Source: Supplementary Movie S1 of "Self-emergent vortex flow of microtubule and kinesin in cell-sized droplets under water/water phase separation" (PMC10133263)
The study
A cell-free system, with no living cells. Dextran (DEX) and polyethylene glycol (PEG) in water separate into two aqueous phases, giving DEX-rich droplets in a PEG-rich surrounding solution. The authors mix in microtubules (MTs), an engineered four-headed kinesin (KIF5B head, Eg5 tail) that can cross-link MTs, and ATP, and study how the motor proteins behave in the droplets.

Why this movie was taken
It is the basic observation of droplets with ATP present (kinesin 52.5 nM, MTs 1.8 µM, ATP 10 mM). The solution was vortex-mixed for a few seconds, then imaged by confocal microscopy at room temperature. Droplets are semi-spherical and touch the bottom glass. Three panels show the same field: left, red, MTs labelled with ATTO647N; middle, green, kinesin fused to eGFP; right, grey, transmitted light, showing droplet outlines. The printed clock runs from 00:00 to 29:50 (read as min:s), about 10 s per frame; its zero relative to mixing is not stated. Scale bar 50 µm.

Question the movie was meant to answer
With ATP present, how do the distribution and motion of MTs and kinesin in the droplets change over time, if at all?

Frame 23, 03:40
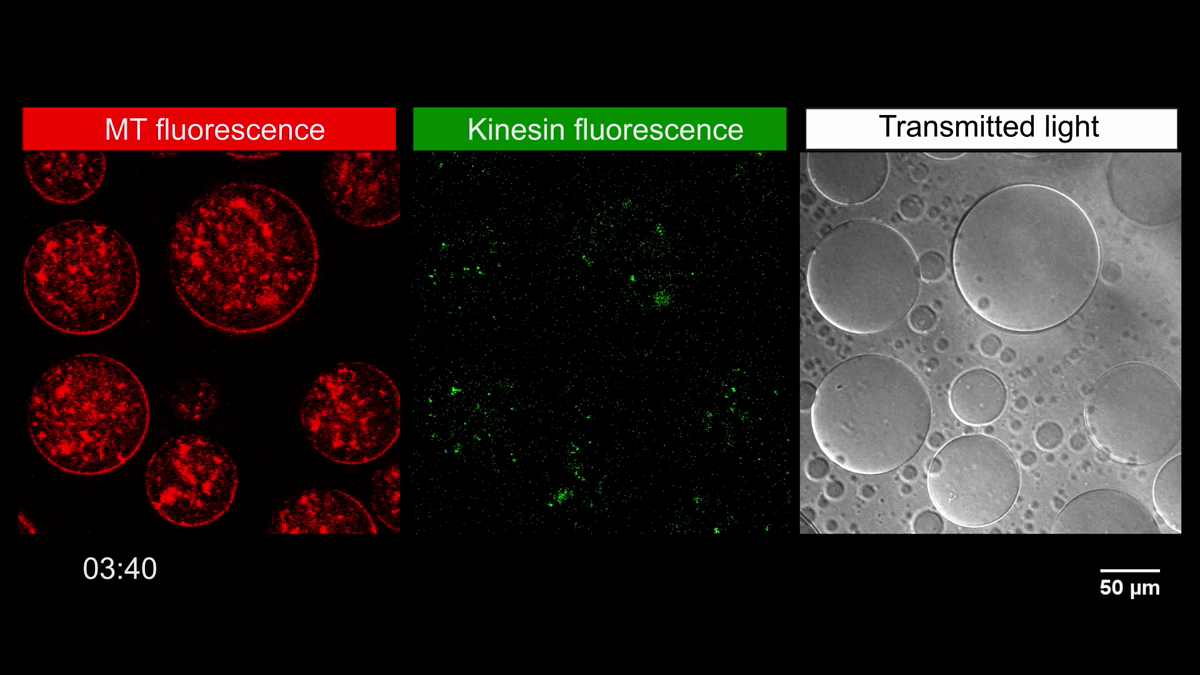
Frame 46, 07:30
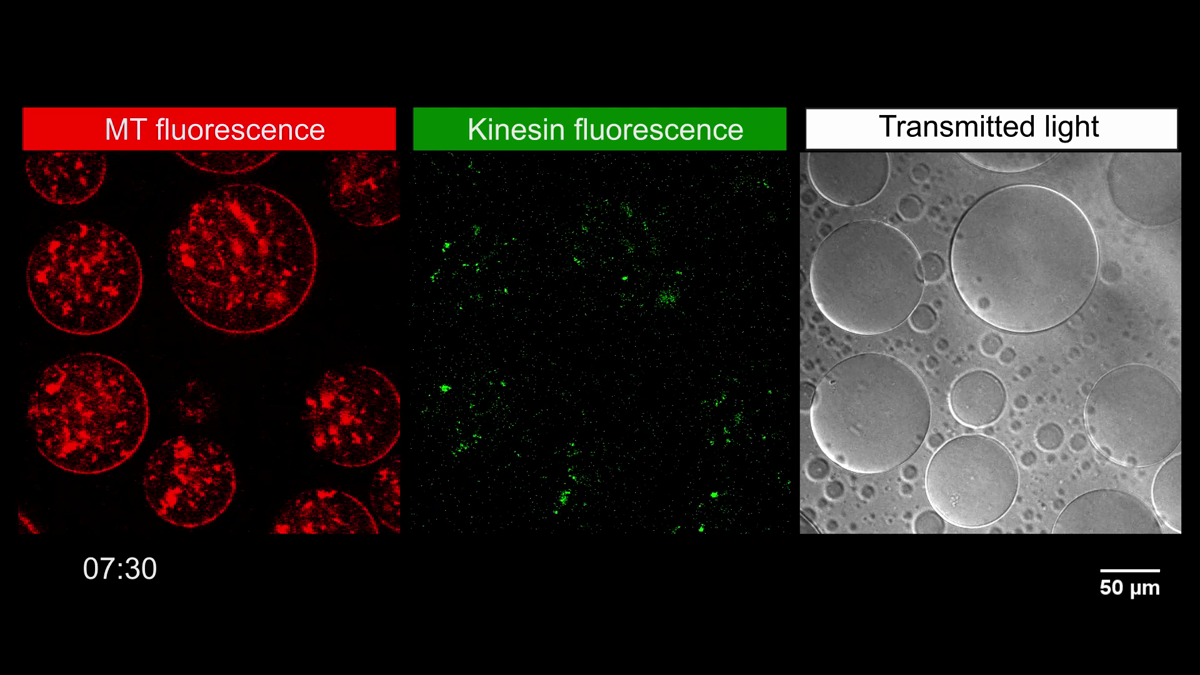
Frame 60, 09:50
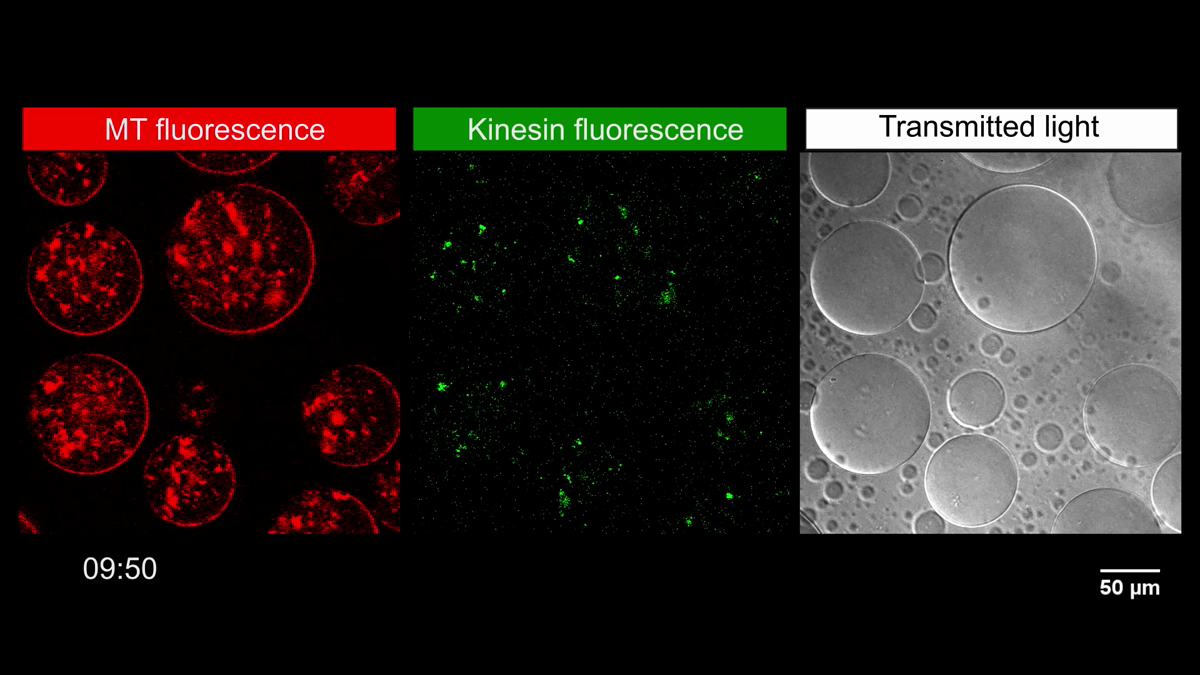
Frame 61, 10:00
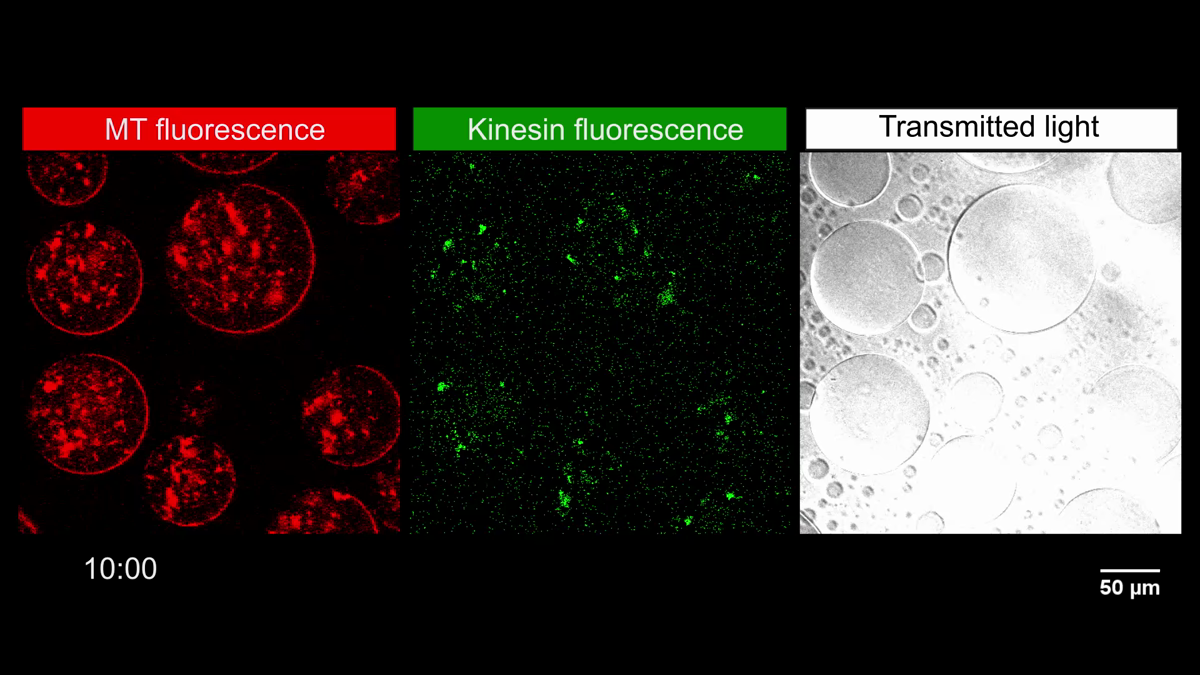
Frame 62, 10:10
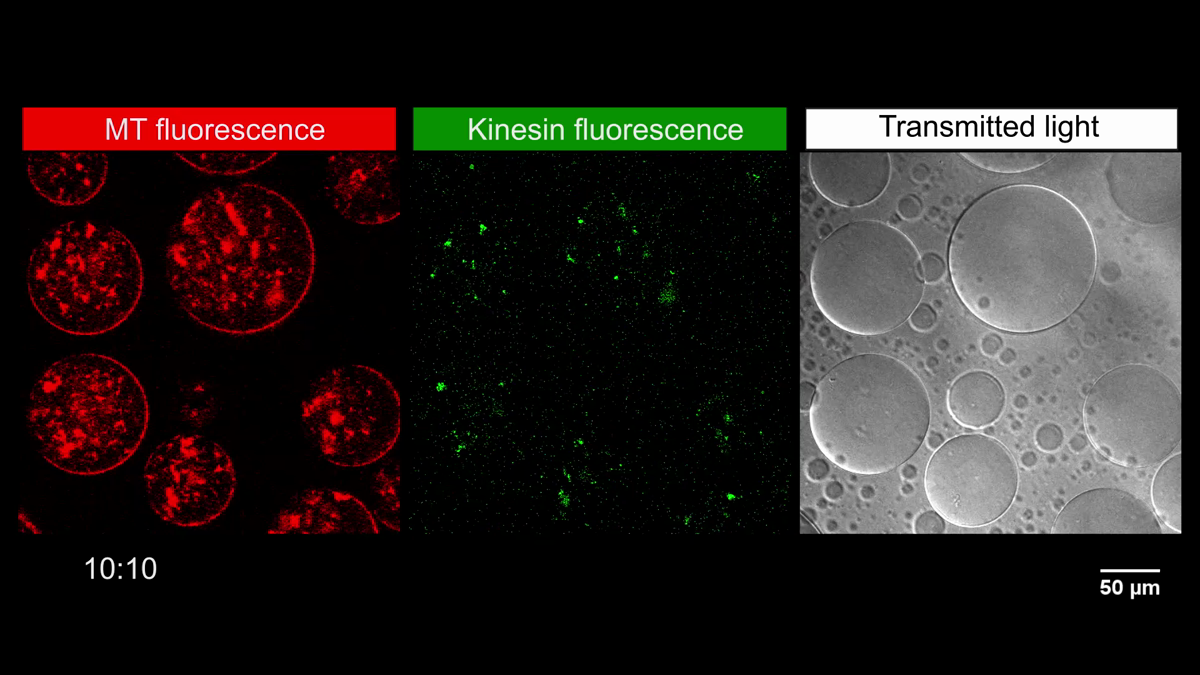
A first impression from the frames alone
A nearly complete microtubule rim breaks symmetry into a one-sided cap, coupled to an internal vortex pair. Seen: the rim starts almost continuous, opens on one side, and ends as a bright arc over about half the outline. Clumps slide along the interface toward the bright side while the centre streams the other way; in the largest droplet two opposite whirls appear by the end. Known: actomyosin layers at droplet interfaces can break symmetry into directed cortical flow. Inference: a microtubule-kinesin film at a liquid-liquid interface may do the same, giving a membrane-free droplet a front and a rear without any template. The background predicts neither cap nor vortices.

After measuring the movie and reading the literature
Microtubule droplets grow a one-sided coat and whirls
In droplets holding microtubules, motors and fuel, the thin microtubule coat really does thin on one side and stay bright on the other while the inside circulates, but this is the source paper's own main result.

What cannot be tested here comes first: there is no ATP-free movie, blocked-motor control, laser cut or time-resolved z-stack. The pattern is seen; its driving force is inferred.

The observation holds. All five measured droplets in S1 end with a bright arc on one side. Rim asymmetry grows from 0.33-0.47 to 0.74-1.32. In the four named droplets the left rim falls from 60-128 to 6-29 grey levels while the right rim rises slightly. The coat was uneven from the start, brighter at the bottom.

Inside, the centre streams away from the cap in five of five droplets at 13 min, and material near the top edge runs toward it in five of five at 26 min. The bottom return is weaker, in three of four measurable droplets. The two-roll picture is thus clear in three of five; in the largest droplet the upper roll is the stronger.

Loss of focus, drift and fading do not explain this: radii are steady, the two sides change oppositely, and neighbours share no drift. S2 repeats the cap in four of four droplets and the backflow in three of four; one runs the other way. S3 shows one established cap. S4, with excess microtubules and the same ATP, moves at only 2-5 nm/s in six of six droplets.

The interpretation is the authors' own. They show this movie with its vortex pairs (Fig. 1c), plot rim against time, flow and model (Fig. 2), and describe the cap, the static state without ATP and the contractile-cortex instability. Figs. S1, S3 and S4 add interface gain, speeds and simulation. Polar actin caps by cortical flow in droplets were published in 2014 (PMC3996625).

Two loose ends remain. All nine caps in S1 and S2 lie within 18 degrees of image right. The authors mention synchrony and a reviewer questioned it. Left-facing caps in Figs. 3c and 4b argue against optics alone; coupling or an outside cue is undecided.

The paper also says droplets follow their cap. Of ten droplets, five moved away from it, three toward it and two sideways. Only the largest S1 droplet, moving 10.9 um the wrong way, clearly exceeds its small neighbours' motion. One droplet is too little to claim reversed propulsion.

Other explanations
1. A complete rim that left the focal plane on one side. For: single plane, hemispherical droplets, no time-resolved z-stack (Fig. S2 is one stack). Against: steady radius, left fades while right brightens, flow on the same axis, kept rims in S4. 0.04.
2. Passive bulk flow (evaporation, gravity) sweeping the film. For: common cap direction within fields. Against: no shared drift (neighbours -3.1 to +1.2 um in x), S4 at 2-5 nm/s, static without ATP (paper). 0.07 as main driver; about 0.35 as the cue that orients an active instability, untested.
3. Optical tilt or scan direction. For: downward rim bias at time 0 in 5 of 5 S1 droplets, rightward caps in S1-S3. Against: growth with time, moving clumps, left-facing caps in Figs. 3c and 4b. 0.03 for the whole effect; may explain the initial bias.
4. Bleaching or display scaling. Against: the two sides change oppositely in the same frames. 0.01.
Remainder (0.05): other motor-driven routes, such as aggregates in the bulk driving the flow.

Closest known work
PMC10133263 (opened; source paper, nearest): same movie, same cap, same vortices, same explanation. Left as new: only per-droplet numbers and the weak motion away from the cap.
PMC3996625 (passages opened; nearest outside paper): uniform actin cortices in extract droplets in oil form polar caps by myosin-driven cortical flow in about 10-20 min. Same sequence and time scale; differs in filament, motor, oil and surfactant.
PMC7349012 (passages opened): directed actomyosin motions in minimal cortices in droplets; differs in filament and lipid-linked interface.
PMC7173961 (abstract only): polar or centred actomyosin contraction in droplets.
PMC13490374 (abstract only): bacteria driving phase-separated aqueous droplets.

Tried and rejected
Phase-correlation drift locked onto a fixed pattern for the right-edge droplet and jumped for some small ones; replaced by circle fitting. A microscope-only cause of the rightward cap was rejected using S4 and left-facing caps in Figs. 3c and 4b. Uniform drift as the cause of motion away from the cap was rejected with small neighbours; one bad small track ('A', fit 6.0 to 3.4) was discarded. In S4, droplet C's constant high asymmetry (0.63 to 0.78) is probably a fit error, since its rim looks complete in the averaged images. The late S4 image shows overlapping outlines where lower-right droplets merge or shift during averaging. Scripts in checks (partly) and 26 failed and were rerun smaller. In a check some fast centre points exceeded the search range and gave no value.

